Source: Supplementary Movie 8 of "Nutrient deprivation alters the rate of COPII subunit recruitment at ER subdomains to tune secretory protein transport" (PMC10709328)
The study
The authors use genome-edited human RPE1 cells (immortalised retinal pigment epithelium) and live imaging to study how COPII coat proteins are recruited at subdomains of the endoplasmic reticulum (ER), and how secretory cargo leaves the ER with and without nutrients.

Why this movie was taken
It tests a cell overexpressing GFP-Sec23b (an inner COPII coat protein) during acute nutrient deprivation (2 h in EBSS, a salt solution). The cargo is ss-DsRed, a red fluorescent protein with an ER export signal, fused to a mutant FKBP that holds it as aggregates inside the ER until the ligand SLF is added to dissolve them. Live confocal imaging; one grayscale panel, taken to be ss-DsRed (channel not labelled; GFP does not appear to be shown separately). Companion movies show cells without GFP-Sec23b, with nutrients or after 2 h or 24 h without. The clock runs 00:00 to 00:30, read as h:min from the stated 180x playback; 11 frames, so about 3 min apart. Whether 00:00 is exactly SLF addition is not stated. Scale bar 10 µm.

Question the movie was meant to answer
After release, where is the cargo in this cell over time, and how quickly does its distribution change?

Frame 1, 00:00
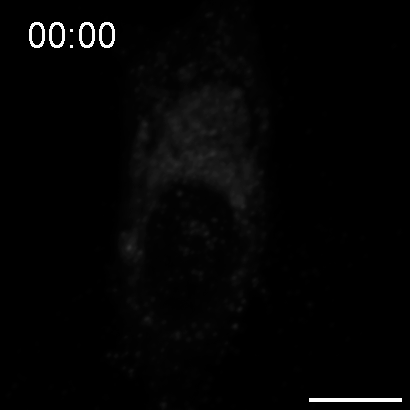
This RPE1 cell makes a secretory cargo, ss-DsRed fused to a mutant FKBP, that clumps inside the ER and cannot leave until SLF dissolves the clumps. Freed cargo normally gathers at ER exit sites, where Sar1 recruits the inner coat Sec23-Sec24 and then the outer coat Sec13-Sec31. It then leaves in COPII-dependent carriers, reaches the Golgi beside the nucleus and is secreted. Two hours in EBSS deprives the cell of amino acids, which in other work slows or remodels ER export. The experiment asks how cargo moves when the starved cell carries extra Sec23b, so that this coat subunit is less likely to be limiting.

At 00:00 the cargo is still dispersed, in keeping with ER retention. It forms a faint, mottled haze in the cytoplasm capping one end of the dark nucleus, with small puncta scattered along the cell's flanks and around the other end. Those puncta are probably cargo aggregates, though some could be exit sites; the ones over the nucleus probably lie in ER above or below it. No compact, bright Golgi-like mass stands out, but the cap lies where a Golgi could sit, so some early arrival cannot be excluded.

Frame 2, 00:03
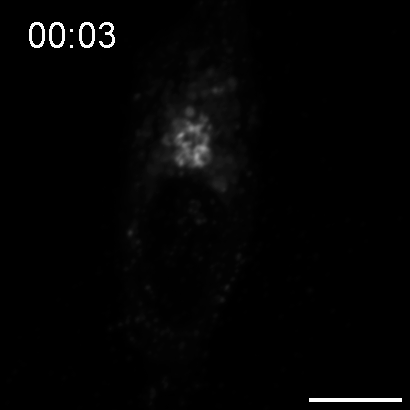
The cell has moved much of its freed cargo out of the ER and into what is almost certainly the Golgi, within a single 3-minute interval. ss-DsRed now fills a compact, bright cluster of loops and short ribbons about 5 µm across, just off the end of the nucleus, where cargo was only hazy before. The surrounding haze has lost a third or more of its signal and many scattered puncta have gone, while the cell's total signal has dropped only about 5%. Cargo has therefore been redistributed, not simply brought into focus. The loops are probably curved or swollen Golgi cisternae, perhaps with adjoining ER-Golgi intermediate compartment.

Such speed implies that COPII-dependent export is working despite 2 h of starvation. Arrival by 3 min is not special to extra Sec23b, since a starved companion cell without GFP-Sec23b also shows a dim Golgi by then. That cell's ER haze has hardly fallen at 3 min, however, so the faster ER emptying here fits ample Sec23b, although two cells cannot establish the cause. If SLF was added before 00:00, the true transit took longer. Remaining puncta along the flanks and over the nucleus may be late-leaving cargo, undissolved aggregates or carriers.

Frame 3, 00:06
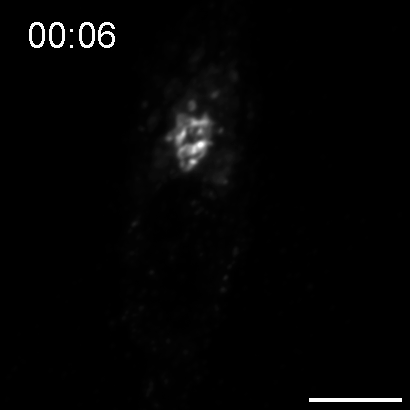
The Golgi is still taking in cargo faster than it sends it out. ss-DsRed has become clearly brighter in the juxtanuclear cluster, while the cytoplasmic haze and many puncta along the flanks and around the nucleus have faded further. These opposite changes suggest that the ER and its exit sites continue to drain toward the Golgi, though a small focus change could contribute.

Within the Golgi, cargo now marks thicker, more continuous ribbons around dark gaps, with a few intense spots, instead of the finer loops at 00:03. Cargo is probably filling and spreading through connected cisternae as the ribbon itself shifts shape; without cis or trans markers, its progress across the stack cannot be read.

A few discrete puncta and a rounder body lie just outside the ribbon. They could be incoming intermediate-compartment carriers or early outgoing ones. Any secretion is not yet enough to lower the Golgi's load.

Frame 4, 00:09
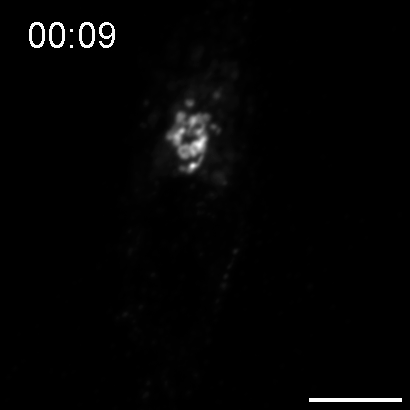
The cell's fast phase of Golgi filling is ending, and cargo has probably begun to leave almost as quickly as it arrives. ss-DsRed in the juxtanuclear cluster is only a few per cent brighter than at 00:06, yet the haze and puncta elsewhere keep fading and together lose about a fifth of their signal. The ER is therefore probably still draining, while the cell's total signal has dropped about 6%. This favours matched inflow and outflow over idle traffic, though bleaching or focus could explain so small a total loss.

The Golgi's shape also changes. The thick ribbons now look like a chain of rounded lobes around the dark centre, including a ring about 1.5 µm across and a thin strand leading to a bright spot nearest the nucleus. Cargo is probably in swollen cisternae or concentrated at their rims, although a curved ribbon seen end-on could look similar. Lobes at the edge could be budding carriers, but none has clearly detached.

The rounder body remains just outside, and a row of puncta along one flank has barely moved, which favours exit sites or undissolved aggregates over moving carriers.

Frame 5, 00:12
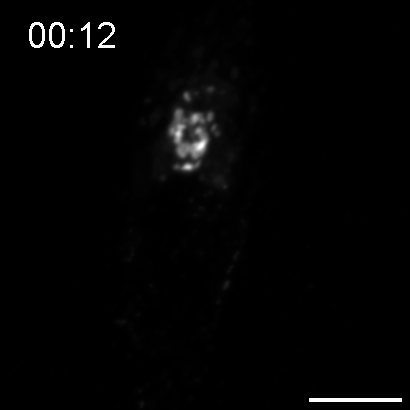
The Golgi has stopped gaining cargo and has probably tipped into slow net loss, so the cell is moving from filling the organelle to sorting and exporting what it received. ss-DsRed in the ribbon is about 5% lower than at 00:09 and the cell's total signal about 8% lower. The haze outside is also still fading, so the missing cargo has not gone back to the ER. Bleaching or slight defocus could still account for a drop this small.

The membranes are rearranging and look less continuous. The strand to the cluster nearest the nucleus has lost its visible link, leaving a short crescent across a dark gap, and a lobe on the far rim now stands apart as a small elongated body. These could be separating cisternae or forming carriers, although thin connections may lie out of focus.

The rounder body outside the ribbon has stretched and sits roughly 0.7 µm farther away. Motor-driven carriers usually cover such a distance in seconds, so a peripheral Golgi element fits as well as an outgoing carrier. The flank puncta largely keep their places, still suggesting exit sites or residual aggregates.

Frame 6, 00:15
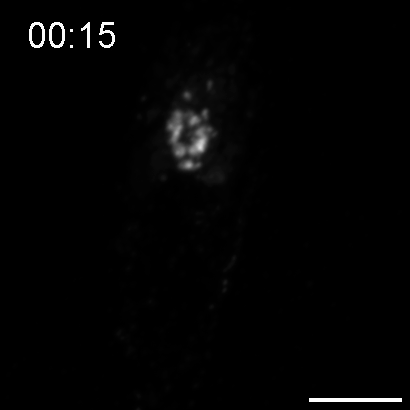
The Golgi is sending out more cargo than it receives, and the loss is growing. ss-DsRed in the ribbon has fallen by roughly 10%, about twice the drop of the previous interval, with its brightest spots on the flank and in the crescent nearest the nucleus both dimmer. The haze has not regained signal, so cargo is not returning to the ER in any visible amount. The flank puncta have dimmed only slightly over the same interval; bleaching or defocus could still add to the drop.

The ribbon is also remodelling in both directions. Two lobes that touched on the side facing the nucleus are now split by a dark gap, while the small bodies along the opposite flank lie against the ribbon or join it. Those bodies were therefore probably cisternal edges linked out of focus, not departing carriers.

The rounder body outside has dimmed but not moved farther away, so it is more likely a peripheral Golgi element than an outgoing carrier. A neighbouring punctum has stretched and lies about 0.5 µm farther out, which is too small a step to show export.

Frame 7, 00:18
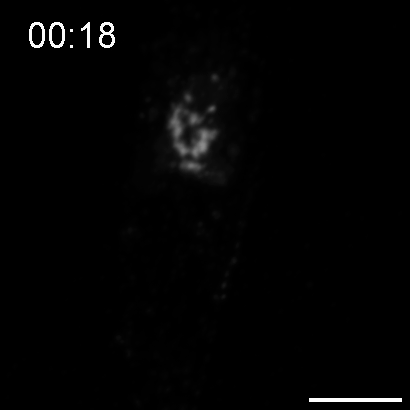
The Golgi is now clearly losing cargo faster than it receives it, with about 15% of its signal gone in this interval. ss-DsRed has dimmed along the whole ribbon, most sharply in its brightest flank lobe, and the thick lobes have become thinner, more even strands in a wider, open U. The crescent nearest the nucleus has become a dimmer bar. Cargo leaving while also spreading within cisternae would explain both changes; bleaching or a focus shift could contribute.

The far-rim body now sits roughly 0.8 µm farther out, with a faint strand pointing back to an inner lobe. It could be a tubule being drawn outward or an outlying Golgi element on a thin connection, and separation is not certain. The punctum beyond it has moved outward by a similar distance. Less than 1 µm in 3 minutes is very slow for a carrier running on a microtubule, so neither body is convincing evidence of export. The rounder body has hardly moved.

The row of puncta along the nuclear flank persists in nearly the same place and at nearly the same brightness while the Golgi dims. This favours anchored exit sites or aggregates and argues against bleaching or defocus as the main cause of the Golgi's loss.

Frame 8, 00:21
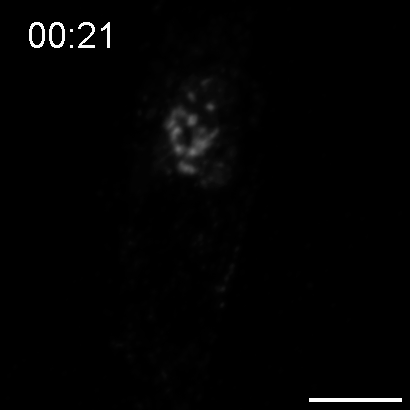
The Golgi continues to empty and now loses about a quarter of its cargo in one interval, the steepest fall so far and the fourth in a row. ss-DsRed has dimmed clearly in both arms of the ribbon, and the ER haze has not recovered to match. The flank puncta have hardly dimmed, so bleaching or a focus change is unlikely to be the main cause. Loss from the cell is therefore more likely than return to the ER, although no fusion at the plasma membrane is visible.

As it empties, the ribbon looks more broken up: the arm away from the exit side has split into short segments, and an inner lobe is now a compact, isolated body. A stubby lobe on the opposite arm has narrowed into a straight process about 2 µm long. Its tip has hardly advanced, so it may be a thinning tubule or a cisterna turned edge-on.

The far-rim body has rounded up and lost its strand, which favours separation, but it has scarcely moved, as expected of an outlying Golgi element. A faint streak now lies near the outer punctum's former position; if it is the same body, it has moved sideways, not farther out.

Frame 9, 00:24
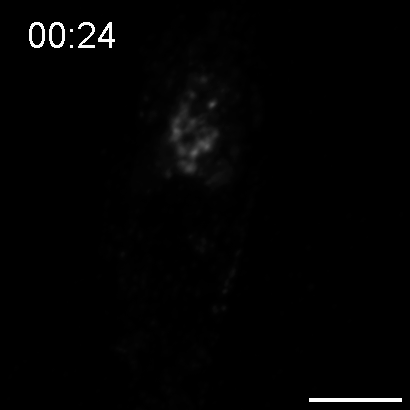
The Golgi is still losing cargo quickly, with roughly another quarter of its ss-DsRed gone since 00:21. The inner lobe shows it most obviously, having gone from a compact body to a dim, slanted bar. The ER haze has not recovered, so the cargo is probably still leaving the cell. A steady fraction lost per interval is what a well-mixed store would show if its outflow depends on how much cargo is left. Bleaching or defocus could account for part of the dimming.

The ribbon has partly rejoined: the segmented arm is now a longer, more continuous strand, and the bar nearest the nucleus has closed most of its gap with the rest. The break-up at 00:21 therefore probably reflected shifting cisternae or links out of focus, not lasting fragmentation. The straight process has given way to a blunt, lobed arm, which weakens the tubule reading.

The far-rim body stays separate and has brightened and lengthened slightly, but has moved only about 0.3 µm outward, far too slowly for a carrier on a microtubule. The streak beyond it is now a faint spot, so its identity remains uncertain.

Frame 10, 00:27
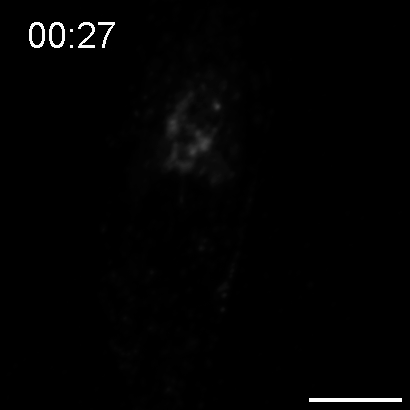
The Golgi keeps emptying at much the same proportional pace, losing roughly another quarter to 30% of its ss-DsRed. Both arms of the ribbon have dimmed, the inner lobe has all but disappeared, and the ER haze still has not recovered. Net export remains the best reading, with bleaching or defocus as possible contributors.

The clearest new sign of outward traffic is a faint, straight process about 3 µm long, running from the nuclear side of the ribbon across the nucleus and ending in a slightly brighter tip. It is probably a Golgi tubule or a tubular carrier drawn along a microtubule above or below the nucleus, though one frame cannot show its direction.

The remaining ribbon has opened into thinner strands around a wider dark centre, with a gap in one arm. The far-rim body has rounded, dimmed and shifted about 0.5 µm sideways. The opposite arm now tapers faintly toward it, so it may still be connected to the Golgi. The flank puncta largely persist.

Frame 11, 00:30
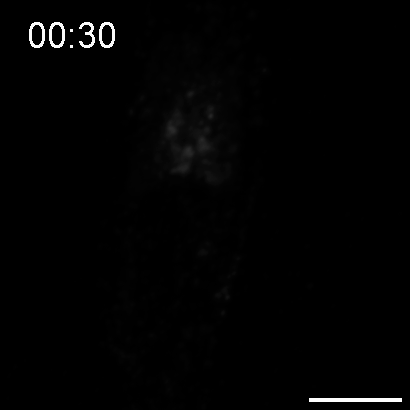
The Golgi has lost another quarter or more of its ss-DsRed and now holds only about a fifth to a quarter of its peak. Both arms have dimmed to separate soft patches, and the ER haze has not recovered, so net secretion remains the best reading. Discrete puncta elsewhere are not visibly blurred, so defocus is not needed to explain the drop. Bleaching may contribute, but the flank puncta have dimmed about half as much as the Golgi since 00:12, so it is unlikely to explain most of the loss.

The process over the nucleus has vanished, which fits a short-lived tubule or carrier that detached, retracted or left focus. The far-rim body is now a dim pair of spots about 1 µm closer to the ribbon, further evidence that it is a peripheral Golgi element and not an outgoing carrier. The tapering arm has left an isolated spot near its former tip. Some flank puncta persist, probably exit sites or undissolved aggregates, and a small group of puncta over the nucleus also remains.

Overall, this starved, Sec23b-overexpressing cell concentrated cargo in its Golgi by 00:03, peaked around 00:06–00:12, and had lost most of it by 00:30, with a half-time of about 7 minutes from 00:18 on. Crediting the extra Sec23b requires comparison across many companion cells.

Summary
SLF should dissolve the ss-DsRed aggregates that hold this cargo in the ER. COPII-dependent export then carries it to the Golgi, from which it is secreted. At 00:00 the starved, Sec23b-overexpressing cell holds cargo as a dim, mottled haze and scattered puncta, consistent with ER retention. By 00:03 a compact juxtanuclear cluster, almost certainly the Golgi, has filled, and the haze has lost a third or more of its signal. The cell's total hardly changes up to 00:06, so cargo has been redistributed. Golgi cargo peaks around 00:06–00:12, highest at 00:09, in thick ribbons and ring-like lobes while the ER still drains, so loading and exit are then roughly balanced. From 00:12 the Golgi dims, slowly at first and then by about a quarter every 3 minutes after 00:18. The ER haze does not recover, so net export is the likeliest explanation. The ribbon thins, opens, separates and partly rejoins as cargo declines. By 00:30 only dim patches remain there, with a few peripheral puncta. Fusion with the plasma membrane is never visible. Bleaching may add to the loss, but flank puncta dim about half as much as the Golgi, so it is unlikely to explain most of it.

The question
The cargo is mainly dispersed in the ER at 00:00, concentrated in the Golgi by 00:03, at its Golgi peak around 00:06–00:12, and down to about a fifth to a quarter of that peak by 00:30. Redistribution into the Golgi therefore takes minutes, and emptying has a half-time of about 7 minutes from 00:18. The movie answers clearly for the main location and apparent timing, shown by 00:00, 00:03, 00:09, 00:18 and 00:30. It answers only partly for transport rates, because the time of SLF addition is unstated, frames are 3 minutes apart, and Golgi and exit-site markers are absent.

The companion movies give a first comparison. The starved cell without GFP-Sec23b also shows a Golgi by 3 min, but its ER haze takes about 15–18 min to halve, against about 3–6 min here, and its Golgi is still full at 30 min. The fed cell fills and largely empties its Golgi within 30 min, as this cell does. Extra Sec23b thus may restore fed-like transport, but each movie shows one cell and the cause needs the full set of replicates.

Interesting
First, the loaded Golgi shows rounded lobes and a ring about 1.5 µm across at 00:09, then thinner strands as cargo falls. The starved companion, whose Golgi does not empty, ends with much larger rounded lobes, so lobing seems to follow cargo load. I am moderately sure of the shape change, but not whether cisternae swell or cargo collects at their rims; cis and trans markers with super-resolution imaging or correlative electron microscopy could test it.

Second, a row of puncta along one nuclear flank and a small group over the nucleus persist while the Golgi fills and empties. They may be slow exit sites, undissolved aggregates or, in a starved cell, perhaps lysosomes holding cargo. Persistence of the row is fairly clear, although individual puncta cannot be followed with certainty. Imaging Sec23b, an outer-coat marker, a lysosome marker and cargo together, with a higher SLF dose, could separate these possibilities.

Third, the Golgi loses most of its cargo with few convincing outgoing carriers; a thin process over the nucleus at 00:27 is the best candidate. The fed companion, by contrast, gains many peripheral puncta as its Golgi empties. In HeLa cells another soluble cargo also reaches the Golgi within 10 min and is mostly secreted by about 35 min (PMC6605799), so the timing is plausible. Export here may use small or fast carriers missed at this sampling. Confidence is low; second-scale volumetric or TIRF imaging and secreted-cargo assays would test this, with bleaching controls.

